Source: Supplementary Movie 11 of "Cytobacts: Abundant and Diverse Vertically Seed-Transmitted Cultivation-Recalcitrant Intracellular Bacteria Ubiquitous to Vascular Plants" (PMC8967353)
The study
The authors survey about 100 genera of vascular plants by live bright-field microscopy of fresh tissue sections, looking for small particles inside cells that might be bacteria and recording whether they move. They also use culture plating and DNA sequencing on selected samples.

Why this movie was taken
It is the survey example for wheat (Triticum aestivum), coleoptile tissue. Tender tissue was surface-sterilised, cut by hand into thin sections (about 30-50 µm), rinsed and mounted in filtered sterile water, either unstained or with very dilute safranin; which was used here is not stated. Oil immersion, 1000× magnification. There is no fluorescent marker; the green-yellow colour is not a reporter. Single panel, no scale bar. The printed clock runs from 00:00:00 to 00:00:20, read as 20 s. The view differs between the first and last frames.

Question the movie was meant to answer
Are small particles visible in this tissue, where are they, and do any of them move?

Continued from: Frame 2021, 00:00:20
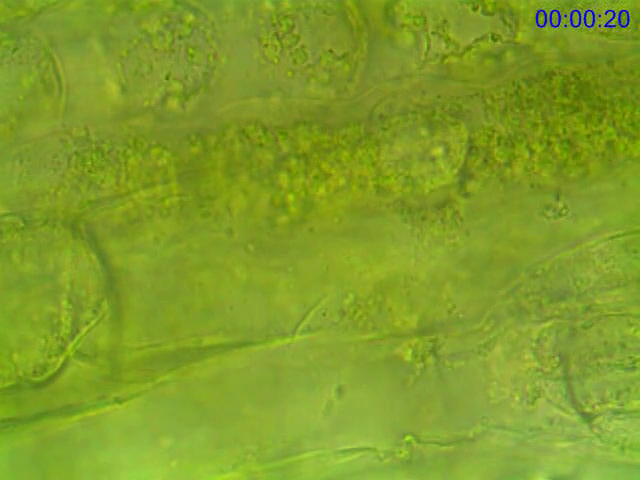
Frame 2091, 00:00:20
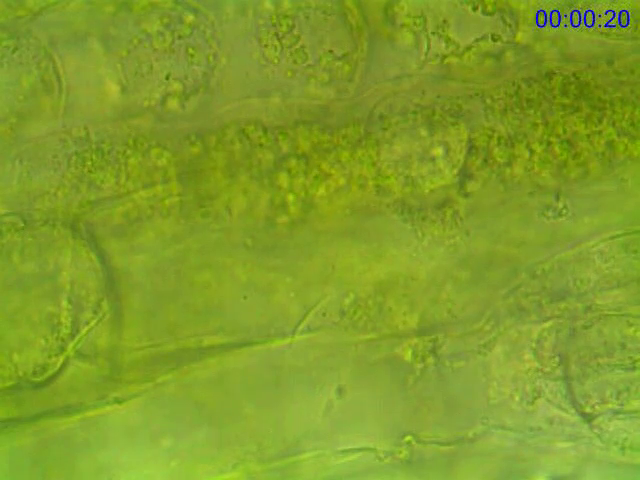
Loose particles keep jostling in the central cell while its cytoplasm stays still. With focus nearly constant, small dark specks over the clear interior appear, vanish and reappear within one small area, shifting back and forth with no net direction, while a dark speck nearer the granules fades almost at once. That is the pattern expected of Brownian motion in watery fluid, vacuolar sap or water that entered through a cut, with particles drifting in and out of a thin focal layer. It strengthens the diffusion reading, although individual specks cannot be matched confidently between moments, so brief swimming is not excluded.

A slightly larger, bright-centred particle nearby holds its position throughout, so my view of the interior specks as all loose was too simple: this one is probably held by a strand or thin cytoplasm. The packed granules, nucleus and plastid-like bodies also stay put, so streaming remains undetected. Motion alone still cannot separate bacteria from organelles or debris.

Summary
Coleoptile cells enlarge mainly by filling a central vacuole, which presses cytoplasm and organelles into a thin layer along the wall. The movie is largely a focal tour of that arrangement: focus is held until about 1.4 s, sweeps one way to about 11.7 s with a pause near the end, sweeps back past its starting depth by 15.3 s, then returns to a plane held from 17.6 to 20 s. At 0 s, walls, clear interiors and scattered granules are visible. By 9 s, an elongated cell shows granules packed around a probable nucleus holding several rounded bodies, while the cells above carry plastid-like bodies around clear centres. Between 13 and 16 s, fine granules appear over the nuclear area, probably its cytoplasmic shell, and over one face of the central cell.

Most depths are visited two or three times, and granules and walls return to the same places to within about 1% of the nucleus's width. I therefore saw no streaming; it was probably slow or halted, perhaps by cutting. Only isolated specks moved, nearly all over the clear interior of the central cell. The walls slope through the section, so the granular and central cells probably overlap in depth; how far remains unresolved.

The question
Small particles are clearly visible: packed around the nucleus (9 and 20 s), along walls and in clumps near the far end wall (9, 14 and 20 s), clustered at the central cell's face (15 s), and as isolated specks over its clear interior (0, 14 and 16-20 s). Most stay anchored. A minority move, best shown when focus is steady, at 0-1.4 s and 17.6-20 s, where about thirty short tracks could be followed. They share no drift, and their mean squared displacement grows roughly in proportion to time, as Brownian motion predicts; sustained swimming was not seen, but brief swimming is not excluded because specks leave the thin focal layer. Nothing here identifies any particle as bacterial: mitochondria, lipid droplets, small plastids or debris would look similar. Motion does not decide it, since in another movie of the study freely suspended rods, probably bacteria, spread with the same time dependence.

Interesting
The moving specks are nearly confined to the central cell's clear interior, while its neighbours' particles stay fixed. That argues for particles within that cell's vacuole, or in water that entered through a cut, rather than debris over the section. Confidence is good for the confinement, low for the cause. Fluorescein diacetate and a vacuole dye would show whether that cell is intact, and a bacterial 16S probe could test identity.

The probable nucleus contains at least two or three rounded bodies at different depths (9-12 s). Several nucleoli would fit wheat, whose nuclei can hold up to four (PMC2585015), but droplets or small vacuoles could look alike. Confidence is moderate for a nucleus, lower for nucleoli. DAPI with fibrillarin labelling would test both.

One elongated cell is packed with fine granules, whereas its neighbours have clear centres (9, 20 s). It may be a metabolically active or less vacuolated cell type, or hold condensed contents after injury. MitoTracker, a lipid dye and electron microscopy could identify the granules.

A granule-lined boundary crosses the corner of the neighbour behind the near end wall (5-6 and 13-20 s). It takes the same form at matching depths in each pass, which favours an oblique wall facet over a retracted protoplast; confidence is moderate. A plasma-membrane dye with a cellulose stain would separate these.

